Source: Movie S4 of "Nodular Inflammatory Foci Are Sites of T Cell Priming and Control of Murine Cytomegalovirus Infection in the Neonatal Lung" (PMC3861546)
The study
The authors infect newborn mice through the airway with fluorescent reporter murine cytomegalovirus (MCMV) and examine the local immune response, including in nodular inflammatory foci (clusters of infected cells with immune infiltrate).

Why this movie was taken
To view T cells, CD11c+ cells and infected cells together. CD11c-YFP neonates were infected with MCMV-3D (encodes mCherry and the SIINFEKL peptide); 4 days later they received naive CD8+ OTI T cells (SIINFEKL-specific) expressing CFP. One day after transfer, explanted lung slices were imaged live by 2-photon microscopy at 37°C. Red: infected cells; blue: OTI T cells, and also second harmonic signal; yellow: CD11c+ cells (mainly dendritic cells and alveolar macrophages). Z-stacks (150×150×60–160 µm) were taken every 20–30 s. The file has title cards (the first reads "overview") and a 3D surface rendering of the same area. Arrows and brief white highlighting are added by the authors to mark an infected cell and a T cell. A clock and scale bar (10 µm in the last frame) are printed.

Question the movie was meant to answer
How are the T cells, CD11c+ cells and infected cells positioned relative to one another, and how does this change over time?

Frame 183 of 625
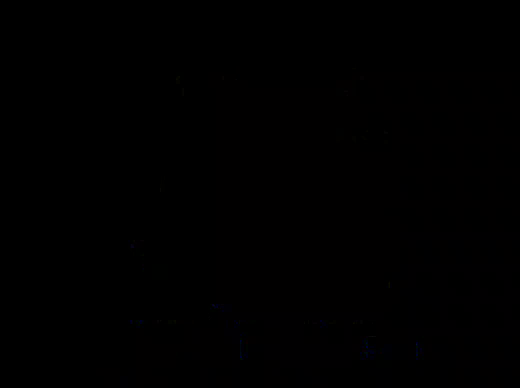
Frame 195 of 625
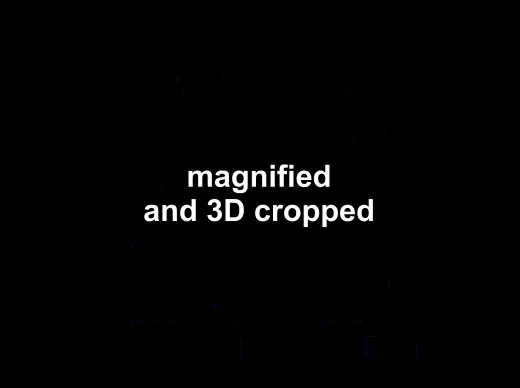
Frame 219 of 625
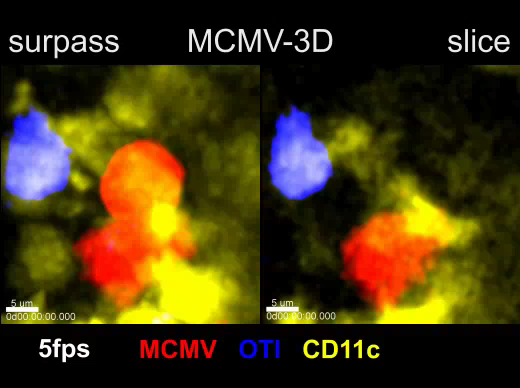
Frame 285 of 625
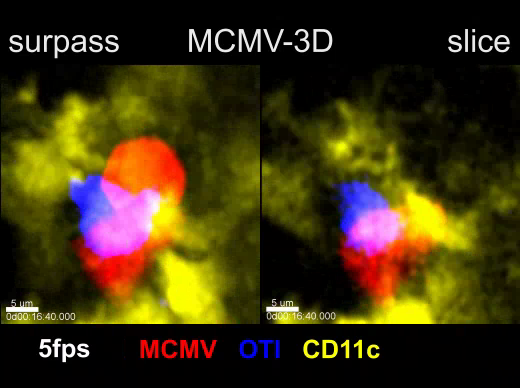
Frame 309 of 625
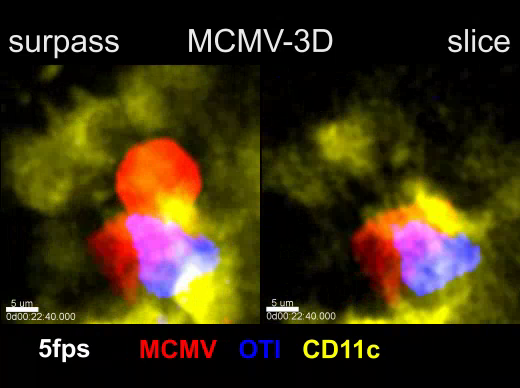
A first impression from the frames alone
The triad the authors point out looks like a short handover: the T cell stays tethered to a CD11c+ cell while reaching the infected cell, then lets go. Seen: by 7:00 the T cell borders a CD11c+ cell. At 10:40 its thin rear still meets a bright YFP spot while its front overlaps the infected cell, and by 14:40-18:40 the rear is free and that CD11c+ cell looks more diffuse. The rendering is fixed at 7:00, so it shows only the pre-release state. Inference: if the rendered bridging APC is this same cell, the three-cell contact lasts minutes, and the CD11c+ cell may act as a stepping stone and not a lasting partner. The match between rendered and cropped cell is not proven.

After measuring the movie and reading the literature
T cell's three-way contact is brief and ragged
In an infected newborn mouse lung, one T cell stretched between a CD11c+ cell and a virus-infected cell for a few minutes, touched the CD11c+ cell again and then left it, but it stayed close to other CD11c-bright material, so this single case does not show that it was handed over.

This rests on one T cell in one focus. Whether the CD11c+ cell guides the T cell cannot be tested: there is no antigen or activation readout, no full image stack, and fused CD11c signal that hides cell borders. Movies S1-S3 have no CD11c label.

The authors show one time point in which a CD11c+ cell touches both a T cell and an infected cell. The first reader proposed that this bridge is brief: the T cell holds on by its rear, reaches the infected cell, then lets go.

The stretch is real. The T cell lengthens from about 12 to 20 µm, with its rear on a CD11c-bright spot and its front over the infected cell. The rear spot and the infected cell are both within 1 µm in 11 of 45 slice frames and 14 of 45 projection frames; after frame 289 this is 0 of 26. The T cell ends 8-15 µm from the spot in both views, so it does leave.

Several measurements count against a simple handover. The T cell had touched and left the same spot before 6:00, and it touched it again at 16:40-17:40. The fading of the CD11c cell coincides with a dip in all colours, as a focus shift would give. A second CD11c-bright cap on the infected cell lies within 1 µm in 36 of 45 slice frames and 40 of 45 projection frames. That does not prove a new partner either: a T cell placed at random meets CD11c signal in 65-79% of trials. Cap and spot may even belong to one cell.

One doubt is largely removed. Positions taken from the rotating rendering match the overview at 7:00 to 1.4 µm if the highlighted T cell and infected cell are the followed ones. With noise added, the followed T cell won in 1,000 of 1,000 trials and the lower infected cell in 966. Figure 8B shows the same scene turned by 180°. That the rendered APC is the rear-spot cell remains inference.

The source paper already plots contact durations from 0 to about 31 minutes and reports APC protrusions linking T cells to infected cells. Figures 6, 7, S3 and S7 add no contact dynamics. In influenza-infected lung, CD8 T cells also contact CD11c+ cells for minutes. What remains new is the time course of this single triad: an ordinary case, and a caution against reading the still as a lasting structure.

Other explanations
1. True handover (the APC guides the T cell to its target): about 10%. For: order of contacts and stretch, 1 of 1. Against: earlier touch-and-leave, re-touch at 16:40-17:40, no functional readout.
2. Rear spot and cap are parts of one sheet-like APC, so contact slides and is not released: about 30%, overlapping with the best explanation and not excluded. For: a dim YFP arc at frames 257-261 and 285-289; linking level 70-100 of 255 in the slice; the rendered APC is labelled by the authors as also touching the infected cell. Against: the link is much dimmer than either end and falls to 20 or is absent late.
3. Focus or z jitter makes the release: contributes at 14:40-15:40 (all channels dip). About 10% for the final separation, which is 8-15 µm in both views.
4. Contact with the same APC at another depth after 18:40: about 10%; the projection also shows a gap, but its depth crop is unknown.
5. Continued CD11c proximity is only crowding: cannot be excluded (65-79% by chance).

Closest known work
Nearest: PMC3861546 (source, opened): same cell, same triad at one time and the pooled contact durations. Left as new: only the time course of this one triad.
PMC3606384 (opened, passages): CD8 T cell-CD11c-eYFP contacts after influenza, mean 7-9 min in lung on days 6-8; also a T cell moving off its APC before dividing, in lymph node. Same transient contacts; no three-way contact with a labelled infected cell in the passages read.
PMC3063765 (opened, passages): CD8 T cells in Listeria foci of spleen make stable interactions with both infected and non-infected DCs; no handover.
PMC6112668 (opened, passages): adult MCMV lung foci and T cell control; keyword search for 2-photon and contact gave no match.
PMC6743022 (not opened, abstract only): transient versus stable T cell-DC contacts by viral inoculum.

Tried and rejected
The rendered T cell being the other OTI cell: rejected (at least 12.4 µm versus 1.4 µm; 0 of 1,000 noisy trials). The CD11c cell dimming as biology: mostly a shared focus dip, small projection drop unexplained. Rear spot and cap as one cell: inconclusive. Continuous CD11c contact as a specific association: weakened by the random-placement test. Repeats in S1-S3: no CD11c label. The replay (frames 353-413) was not counted. Literature searches for dual or tethered contacts gave no closer match.

